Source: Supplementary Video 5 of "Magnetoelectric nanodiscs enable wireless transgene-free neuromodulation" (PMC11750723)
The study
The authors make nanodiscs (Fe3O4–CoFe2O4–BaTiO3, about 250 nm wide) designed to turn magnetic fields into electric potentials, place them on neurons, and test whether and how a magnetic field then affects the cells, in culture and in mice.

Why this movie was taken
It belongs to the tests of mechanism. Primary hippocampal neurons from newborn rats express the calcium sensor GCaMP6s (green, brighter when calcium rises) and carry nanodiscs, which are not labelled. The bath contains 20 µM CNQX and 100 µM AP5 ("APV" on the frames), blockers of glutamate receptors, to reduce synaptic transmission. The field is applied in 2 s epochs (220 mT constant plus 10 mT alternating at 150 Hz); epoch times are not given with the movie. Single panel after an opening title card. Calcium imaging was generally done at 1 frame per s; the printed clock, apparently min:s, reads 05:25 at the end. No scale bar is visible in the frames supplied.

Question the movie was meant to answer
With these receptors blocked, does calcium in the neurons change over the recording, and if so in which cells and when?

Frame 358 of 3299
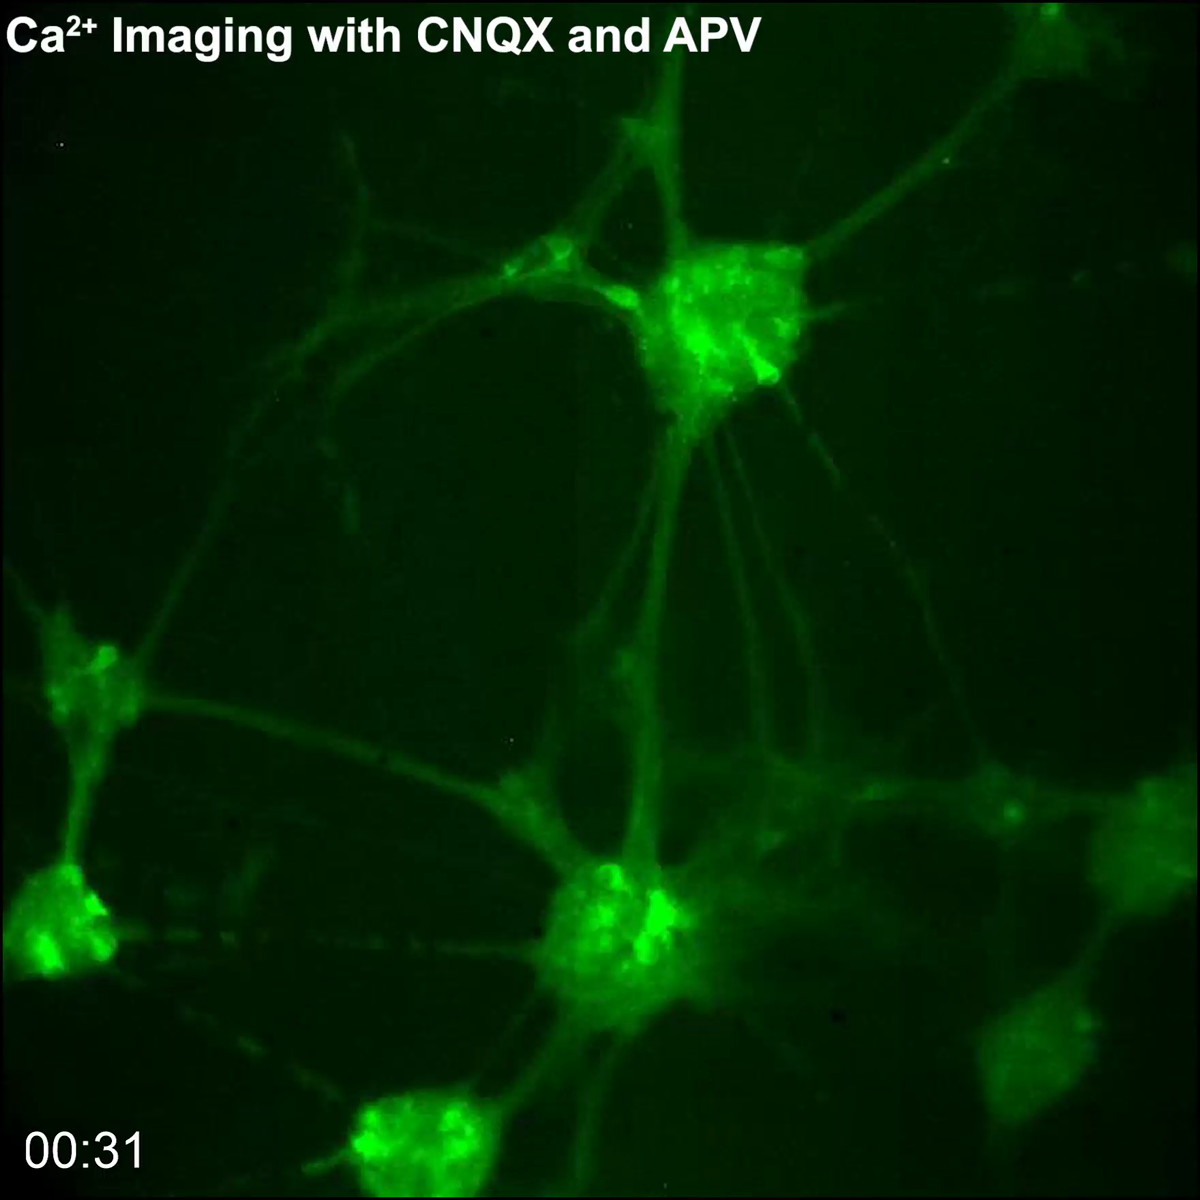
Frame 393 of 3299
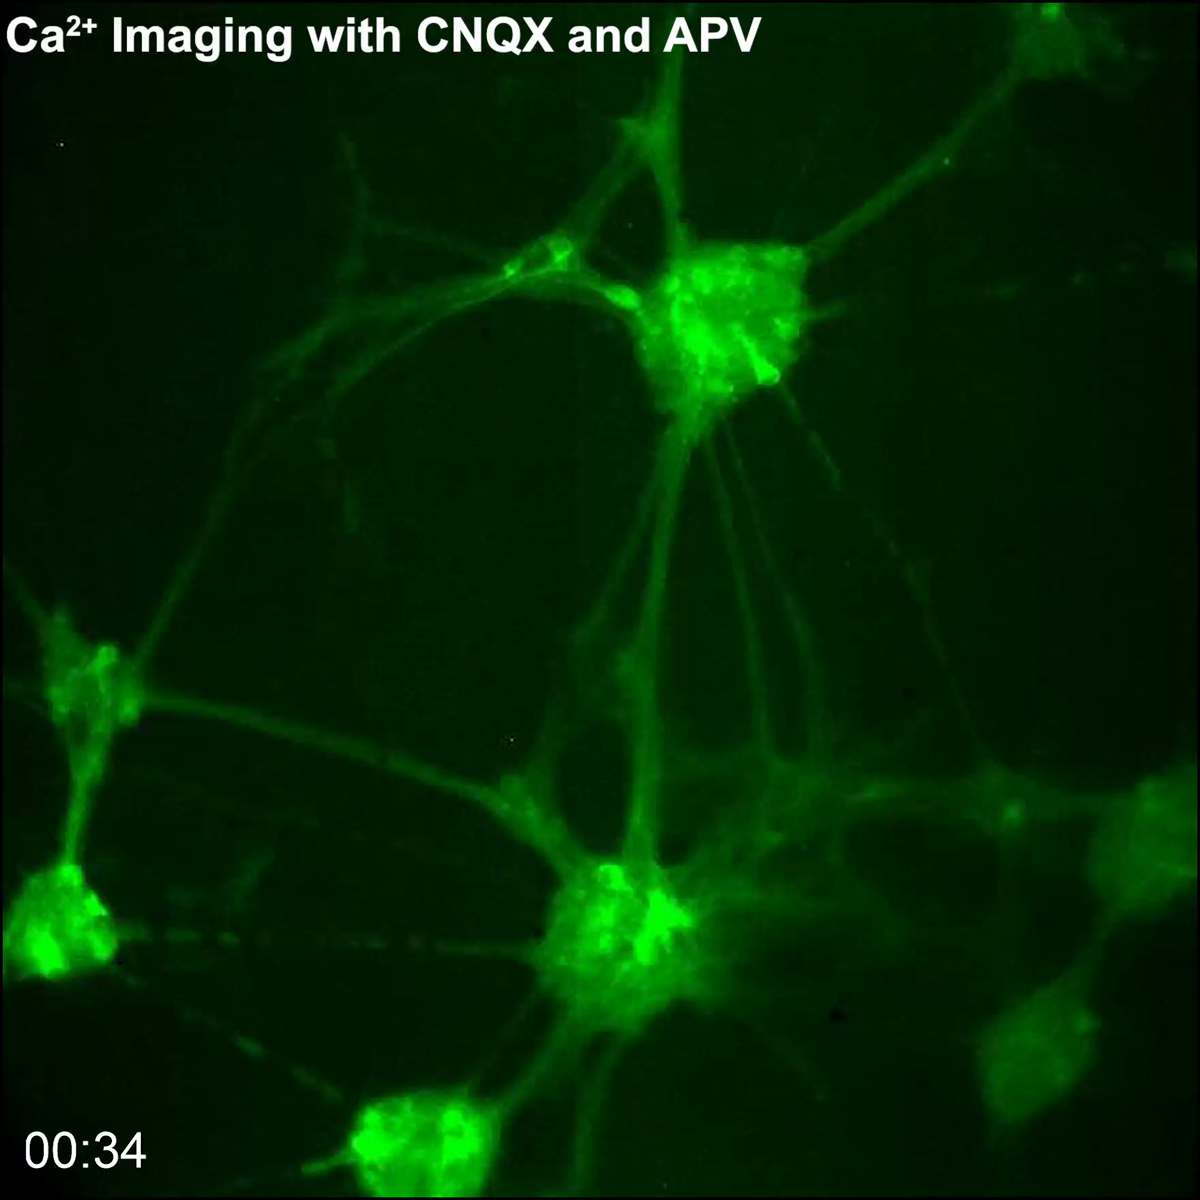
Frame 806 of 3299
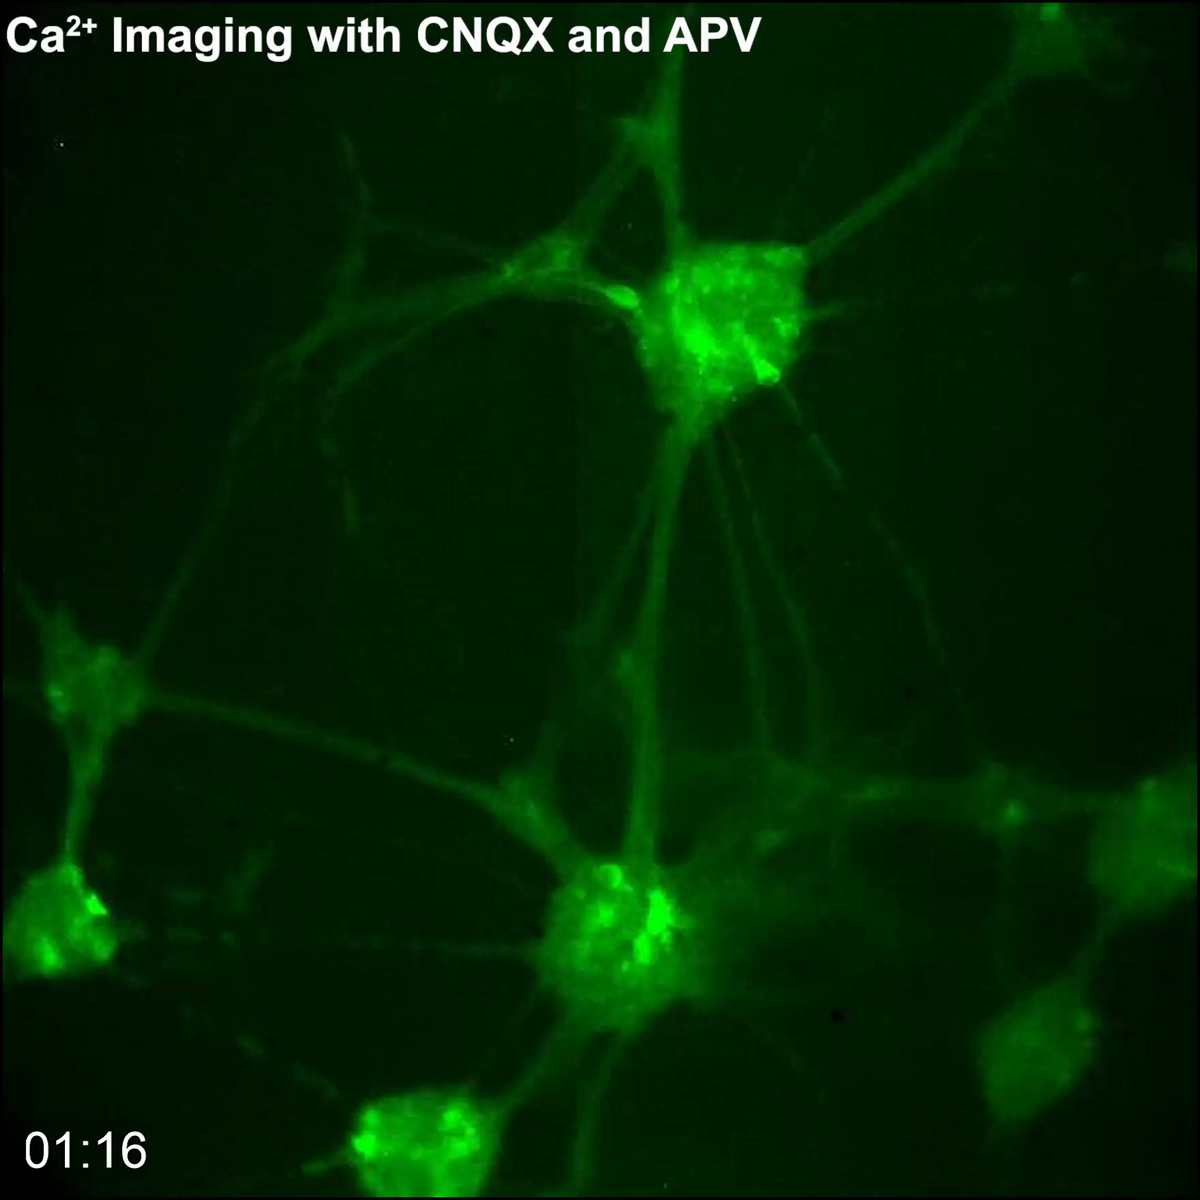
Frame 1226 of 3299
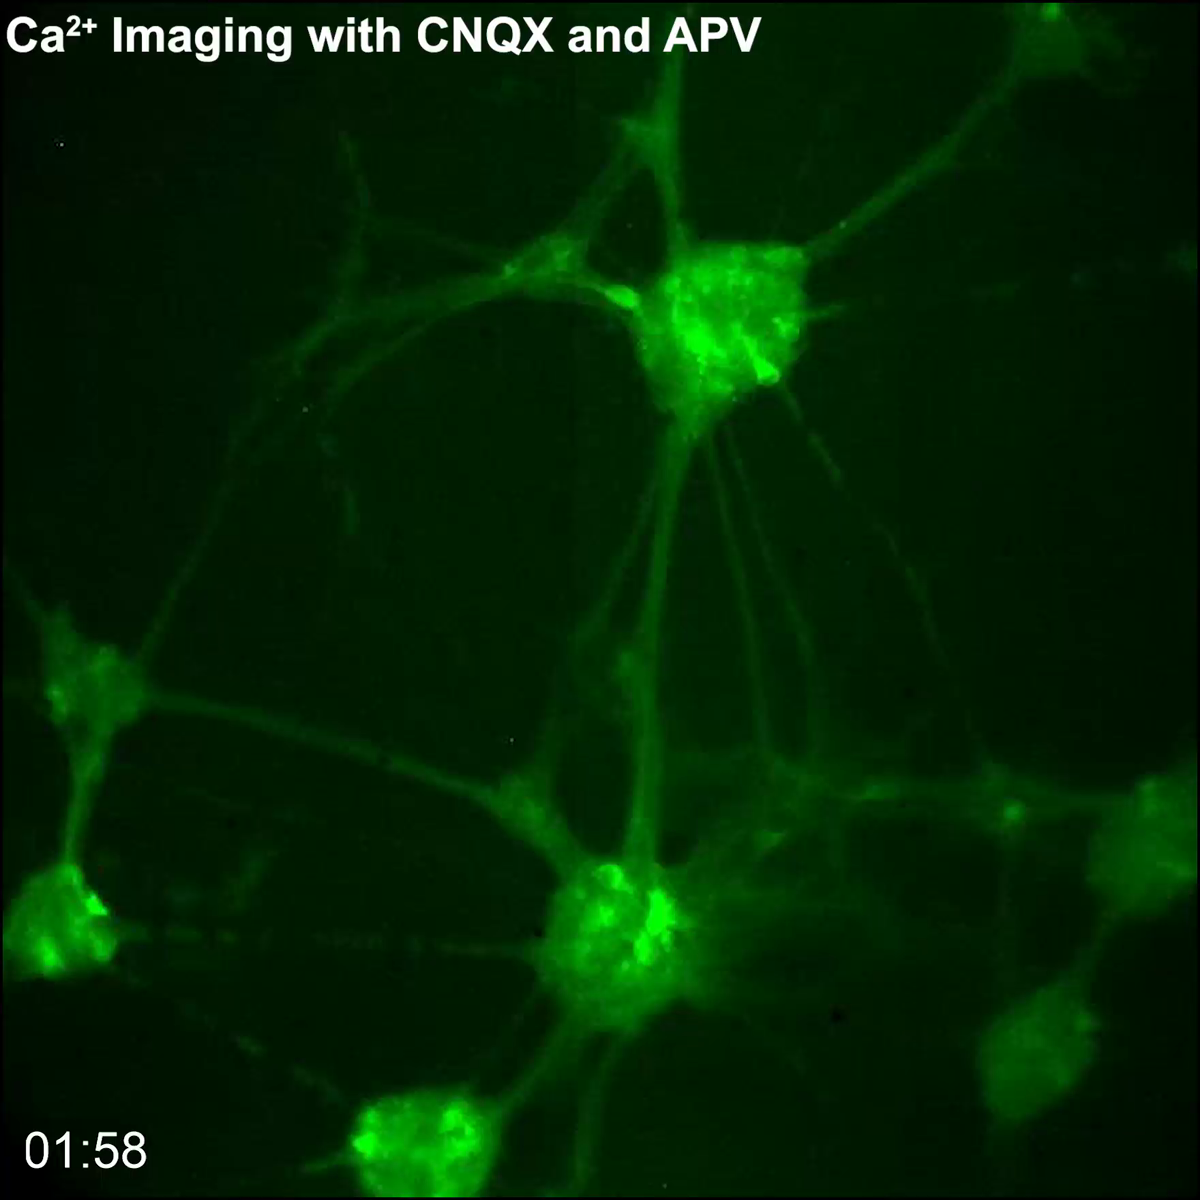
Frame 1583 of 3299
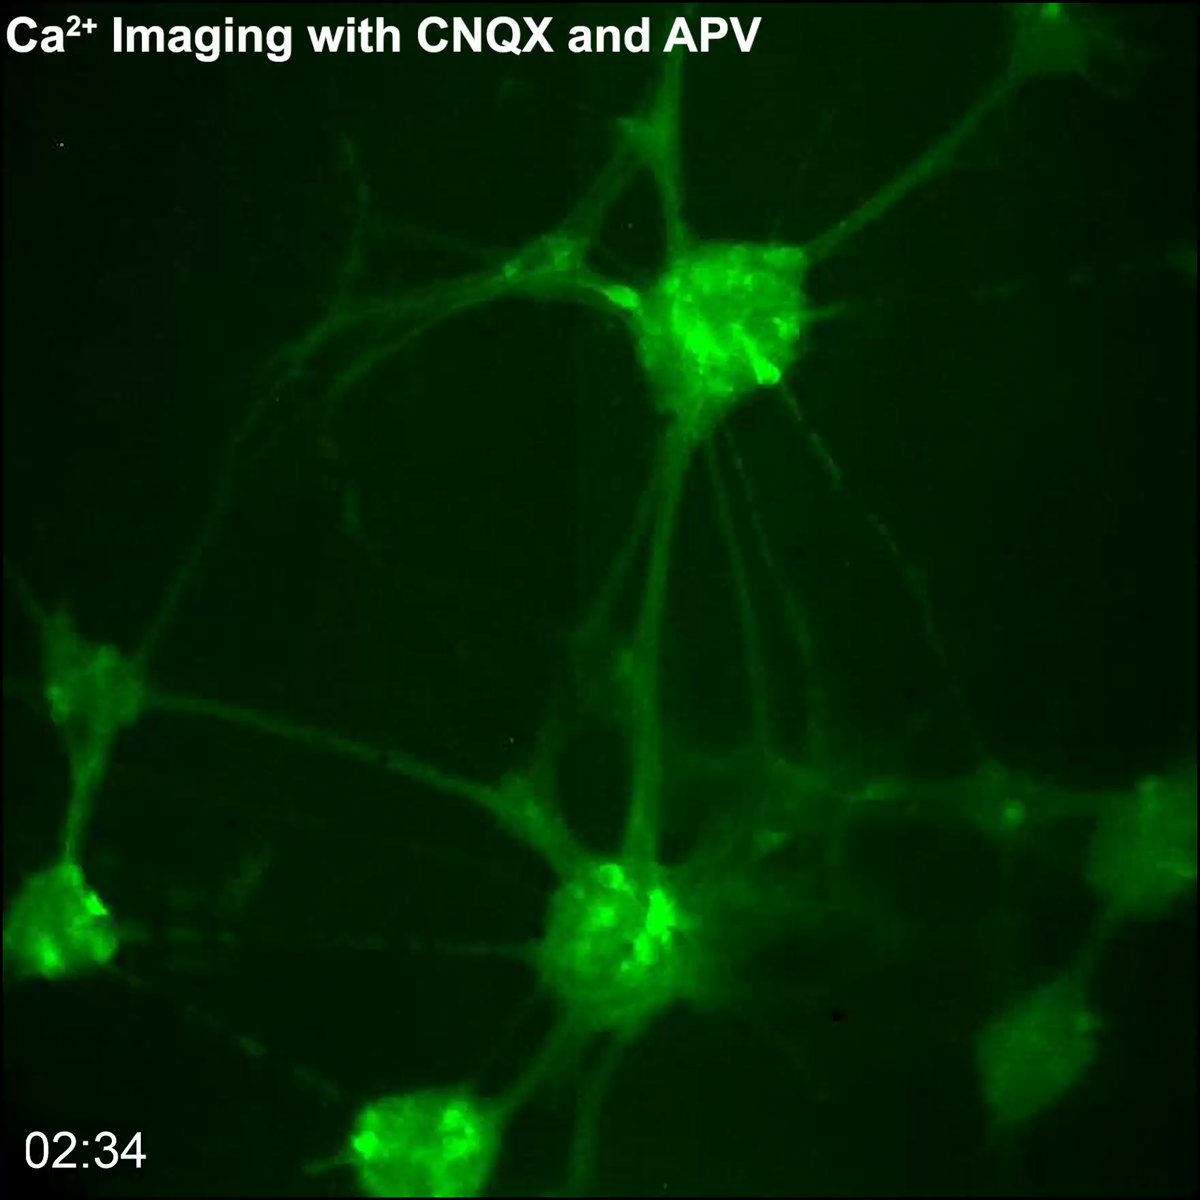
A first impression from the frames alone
The response to the field matches the size of the group events the network is producing at the time. Seen: before 02:35 every group event in view is weak and strongest in the left-hand clumps (the opening decay, 00:28, 00:34, 00:37). The field response at 00:28 has nearly the same size and distribution as the unlabelled rise at 00:34. From 02:36 every group event is strong everywhere, and the field response at 03:29 resembles the unlabelled burst at 04:32. Inference: the field may act as a trigger that releases whatever event the network is ready to produce, rather than imposing a fixed drive set by each cell's disc load. If so, response amplitude in such cultures would measure network state more than magnetoelectric strength. With only two positive epochs, this could be chance.

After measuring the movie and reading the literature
Field burst size does not track spontaneous bursts
In this recording two of three magnetic pulses were followed at once by bursts that lit up much the same structures as the network's own bursts, but their size did not follow that of the bursts nearest in time.

Hippocampal neurons carrying magnetoelectric discs, with their main glutamate receptors blocked, still produce group calcium events. The first reader proposed that a field pulse releases whatever size of event the network is producing at the time. The tests that would settle cause, a map of disc load and many more epochs, cannot be run on this movie.

Some of the observation is there. Of three labelled epochs, the first gives a weak rise strongest on the left, the second gives nothing beyond label text, and the third a strong rise everywhere. The weak response resembles the rise six seconds later, and the strong one the burst at 04:32. Early events are more left-weighted than later ones at comparable small amplitudes.

The size rule fits one of three epochs at most. The events on either side of the strong response, at 02:36 and 04:10, are at least 1.7 times larger, though clipped, and 2.5 to 3 times longer. The matching burst is the third one after it. The early partner sits on the decay of the field response and may be its after-discharge, and its left weighting is measurably stronger. The null epoch, with the highest resting fluorescence, was left out.

In Video 3, nine of 16 epochs respond, more than chance timing predicts, with a threshold I chose. Response size is unrelated to the previous, next or nearest unlabelled event (rho -0.12, 0.13, 0.07). In TTX, one of three epochs lies in the range of its neighbours and the third far exceeds them.

The milder trigger idea survives with less force. Both responding epochs here share maps with six of seven unlabelled events, and Video 3 agrees on average. Video 1 is mixed: the weak third response matches an event before any field, but the two strong ones do not. Map similarity may also reflect shared anatomy, and I ran no null model for that. I put the trigger reading at about even odds for this movie; it is an inference.

The paper plots these unlabelled bursts in Fig. 3h and Supplementary Fig. 23b, and I found no comparison with evoked ones in the passages searched. Its averages show no visible response at the first epoch and a large one after the second, unlike this movie. The nearest paper I opened, PMC5567348, already shows that stimulation triggers endogenous bursts in culture, and PMC3240185 that network state sets the response. What is left is a new setting with an untested cause.

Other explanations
1) The size match is coincidence plus selection (two positive epochs, null dropped, best-looking partner picked). FOR: E3's neighbours do not match; Video 3 size vs previous, next, nearest spontaneous size rho -0.12, 0.13, 0.07 (p 0.62-0.80, n 15-16). AGAINST: the early/late change in left weighting is real; in the first nine epochs of Video 3 rho with the next event is 0.62, p 0.08, uncorrected. About 85%.
2) 00:34 and 00:37 are after-discharges of E1. FOR: they ride on its decay, and no other group event follows until 02:36. AGAINST: not separable at 1 fps; 00:37 correlates poorly with E1 (0.17). About 60%.
3) Slow change in excitability (drug wash-in, light, earlier stimulation) makes later events larger and less left-weighted. FOR: step between 00:37 and 02:36. AGAINST: one step, one recording, drug timing not known to me. About 40%, compatible with the main reading.
4) A positive epoch is a spontaneous event that fell on the label. FOR: six unlabelled onsets in 325 s. AGAINST: both begin within the 2 s label; simple arithmetic, not a run test, gives about 4% per epoch if onsets are unclustered, and they are clustered. About 15% for at least one, 2% for both.
5) Fixed drive by disc load sets the pattern. FOR: evoked maps E1 and E3 onset are very alike (0.95). AGAINST: same field gives none, weak and strong. Untestable here; about 25%.
6) Display artefact: clipping and label overlay. Label rows were excluded; rejected as the cause.

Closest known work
Nearest: PMC5567348 (opened by keyword): electrical stimulation of cultured cortical networks triggers endogenous burst patterns, largely independently of the stimulated site. Same as the trigger reading; differs in cortical cells, electrodes, rank order, and (in what I read) no glutamate blockers. Left as new: only the setting, magnetoelectric discs and glutamate blockers, and that is untested as a cause.
PMC3240185 (opened whole): response length grows and delay shrinks with time since the last burst. Same: size depends on network state. Differs: state is recovery time, not neighbouring event size. Video 3 shows no such relation (rho 0.12, p 0.67).
PMC5882875 (opened by keyword): evoked bursts visually resemble spontaneous ones, and responses vary with time since the last burst.
PMC13426097 (opened by keyword): magnetoelectric particles under static field raise slow-oscillation frequency in cortical slices; rate, not evoked size.

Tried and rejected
Pure amplitude scaling as source of the left bias: rejected. Baseline as predictor: highest baseline, no response. Time since last event in Video 3: rho 0.12, p 0.67. Nearest event as best spatial match in Video 3: ranks 1, 4, 2, 5, 4, 5, 4 of 10. Positive control for the map test: it separates two event classes in Video 1. E2 'rise' in lower regions: label text.
Cautions on my own tests. Video 3: 9 of 16 responses, binomial p 0.014, circular shift p 0.02, but the 0.06 threshold was mine, the last epochs are about 10 s apart so they are not independent, and at 1981 the peak falls on the label frame itself, so the rise may have begun before it. Video 4 (TTX): E1 5.4 vs unlabelled 6.9 and 8.5 (in range, for the size match), E3 23.2 (out of range); the unlabelled maximum listed beside E2 came from a window containing E2 and is not a comparison, whereas the peak list of a check gives E2 0.30 against 0.09 and 0.13 nearby at frames 1123 and 1333. Its E3 rise may start slightly before the label. Video 1: I first labelled the 43 s event unlabelled; a check shows it starts just after the first ON label ends, so it is a post-field event.

